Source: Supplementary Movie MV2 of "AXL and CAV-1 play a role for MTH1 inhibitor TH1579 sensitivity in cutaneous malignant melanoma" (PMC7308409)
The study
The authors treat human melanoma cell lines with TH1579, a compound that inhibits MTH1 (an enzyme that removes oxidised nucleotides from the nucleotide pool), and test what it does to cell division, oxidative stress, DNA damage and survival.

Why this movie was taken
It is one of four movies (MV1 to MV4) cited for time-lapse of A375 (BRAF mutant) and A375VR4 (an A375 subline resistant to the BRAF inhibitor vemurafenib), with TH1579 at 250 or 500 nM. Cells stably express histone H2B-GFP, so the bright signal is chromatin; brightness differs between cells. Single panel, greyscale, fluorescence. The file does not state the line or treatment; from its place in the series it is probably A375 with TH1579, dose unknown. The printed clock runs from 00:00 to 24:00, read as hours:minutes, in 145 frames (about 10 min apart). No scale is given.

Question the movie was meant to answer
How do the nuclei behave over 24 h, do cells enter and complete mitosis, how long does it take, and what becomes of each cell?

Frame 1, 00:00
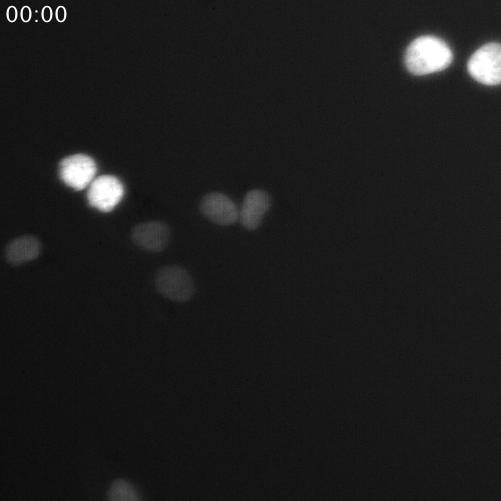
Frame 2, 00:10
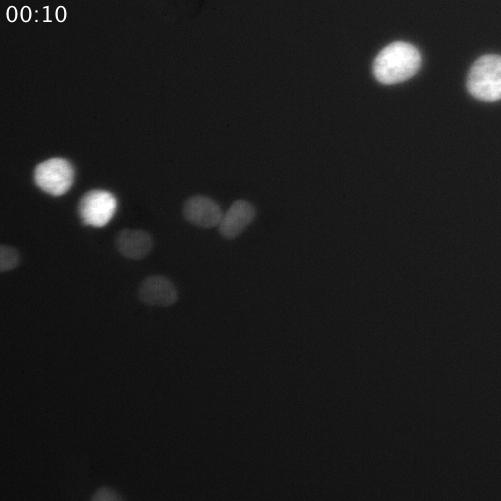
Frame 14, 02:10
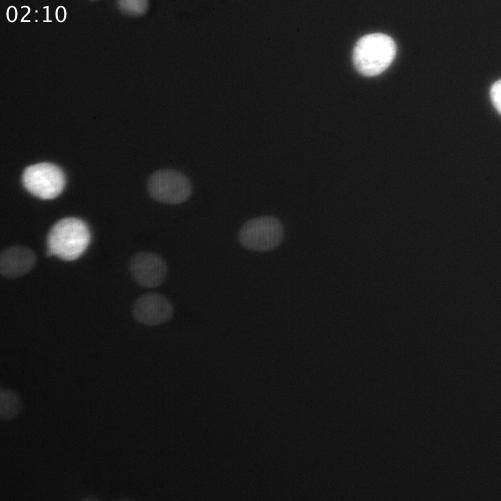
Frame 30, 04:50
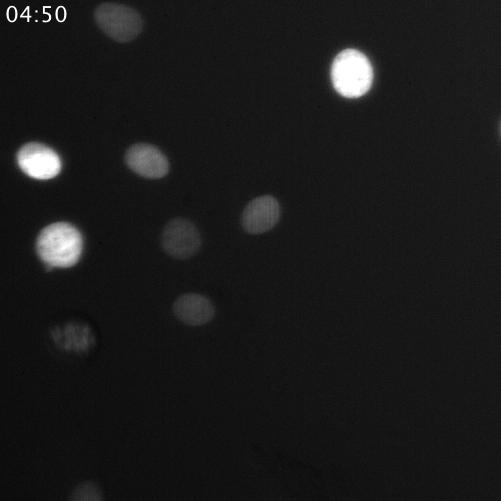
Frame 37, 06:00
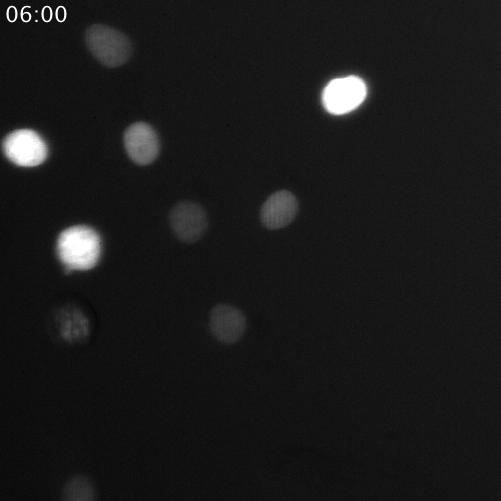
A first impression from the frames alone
One of two probable sisters steadily raises its H2B-GFP signal while the other rises much less; the brighter one enters mitosis later and is the only probable survivor. Seen: the two nuclei look equally dim at 00:00. The future upper-left nucleus is visibly brighter than its partner by about 06:00, clearly so by 09:00 to 11:00, and close to the brightest class by 13:50. Its outline does not shrink enough to make this look like simple compaction. The two dimmest nuclei also diverge: the lower cell ends up brighter than the dimmest. In both pairs the brighter member enters mitosis about an hour later (13:10 versus 14:10; 12:00 versus 13:20). Known: H2B accumulates through S phase, but constant expression should change sisters alike. Inference: the reporter promoter, or histone supply, may have been switched up in one cell by stress, a transcription burst or different S-phase timing. That state may go with later entry and with slippage instead of death. Sisterhood is assumed and numbers are tiny.

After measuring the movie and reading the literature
Twin nuclei diverge in reporter glow, drug-free too
One of two equally dim, probably sister, melanoma nuclei became more than twice as bright in its histone tag as the other before dividing, but 2 of 7 pairs in the untreated control also split about twofold, so the drug is not needed to explain it and brightness did not predict fate.

What cannot be tested comes first: whether the two MV2 nuclei are sisters (their division precedes the movie), whether the promoter is the cause, and whether the drug makes such splits commoner (one clear treated pair).

Two small touching nuclei start MV2 equally dim in H2B-GFP. The one that moves to the upper left gains 4.6-fold in total signal before mitosis, its partner about 1.8-fold; their ratio goes from 0.93 to 2.3. Aperture, background, focus and plausible display curves do not remove the gap. The observation is confirmed for 1 of 3 putative pairs. The bright pair drifts apart by 11-12% while it can be followed, though partly saturated; the dimmest two differ by 11% late on.

Replication should roughly double chromatin-bound reporter. A near-steady 4.6-fold gain beginning within about 1.5 h points instead to unequal net production of H2B-GFP. The construct is lentiviral with a CMV promoter, where variegated output is expected. That mechanism is inference.

The deciding comparison is MV1, the same line in DMSO. Two of seven pairs reach about twofold: one goes from 22k and 21k to 81k and 40k, cleanly separated; the other passes 1.6-fold and reaches about twofold with touching masks. The other five stay at or below about 1.35. In MV3, the resistant subline in DMSO, 0 of 5 pairs exceed 1.2, with shorter follow-up; the one treated MV4 pair stays equal for the 4 h readable. Large splits are thus a minority event, and the MV2 pair is the most extreme measured, but TH1579 is not needed for one.

The links to timing and fate do not hold generally. In MV2 the brighter member enters mitosis later in 2 of 2 pairs, one of them weak. In MV1 the brighter enters first in 2 of 2 scorable pairs, one assumed to be sisters. That is 2 of 4. The bright upper-left cell does leave mitosis with one large nucleus, but the lower dim cell also keeps one compact nucleus, and other bright cells die.

Figs 2 and 4 plot mitotic time and fate, never reporter level or sister relation. PMC6418128, opened, already measures sister divergence in reporter activity, and PMC3351450 describes transgene variegation. What remains new is a numerical example in this cell line. Its use is cautionary: H2B-GFP brightness here should not be read as DNA content or lineage.

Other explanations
- Focus, thickness, compaction, illumination or display (about 3%): against, checks.
- S-phase timing or DNA content (about 5%): replication gives about 2x, not 4.6x at a near-steady rate starting within about 1.5 h, and both sisters should be 4N at entry. No S-phase marker, so untested directly. It could explain the small C/D difference.
- TH1579 stress induction in one cell (about 8%): not excluded for A, whose gap is the largest measured; unnecessary given 2 of 7 in DMSO.
- Other or unknown, e.g. H2B-GFP turnover (about 4%).
Separate questions, not part of that sum:
- A and B are not sisters: about 15%. This would remove A/B as a sister case but not P5 or P4, which were seen from division.
- Bright state goes with later mitosis: brighter entered later in 2 of 2 MV2 pairs (A/B, and weak C/D), earlier in 2 of 2 scorable MV1 pairs (P5: bright in anaphase at f145, dim still interphase; P7, assumed sisters: 87k cell condensed by f53, 69k cell still interphase at f57, condensed by f59). Overall 2 of 4, so no consistent rule; a drug-specific reversal cannot be excluded on these numbers.
- Bright state goes with survival: not supported; D also keeps one nucleus and E, F and G, all bright, do not look like survivors where followed (F and G die by shape; E leaves the field).

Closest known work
Nearest opened: PMC6418128 (keyword passages). Same: reporter activity in sister cells over one cycle, sister levels diverging at gene-specific rates, widely different cell means for a lentiviral pGK reporter (CV 0.7). Differs: mouse ES cells, short-lived luciferase, strong sister correlation as the main finding.
PMC3351450 (keyword passages): retroviral transgene pulsing in ES cells; its introduction describes variegation and, citing work I did not open (Ramunas 2007), EGFP fluctuation over generations and within one cell. Differs: EF1a promoter, seconds to minutes.
Search-result openings only: PMC10929117 (sister transcriptomes diverge), PMC2408727 (promiscuous H2B-GFP transgene).
Left as new: only a quantified example in A375 CMV-H2B-GFP cells, up to 2.0x in DMSO and 2.3x in TH1579.

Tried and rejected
- Gamma, aperture, focus, background and compaction as causes: rejected.
- C/D as a strong second example: rejected (11% at f69). E/F as a stable internal control: weakened (drifts to 0.88, saturated).
- Switch time: the best broken-stick break is at the first frame, so no discrete onset.
- MV1 P8 and MV3 Q1, Q2, Q4 dropped: tracks merged, or passed through a division (the Q1 curve plotted in a check is not a valid sister ratio). P4 reading at f124 (207k) is a merged mask.
- MV3 retained pairs, clean frames only: Q3 1.05-1.09, Q5 0.84-0.97, Q6 0.99-1.10, Q7 0.92-0.98 (5 frames), Q8 1.01-1.02; Q3 and Q6 have up to about 10% saturated pixels.
- MV4 pair after f44: masks merge with neighbours, readings discarded.
- Brightness as a correlate of entry order (2 of 4) or survival: rejected.

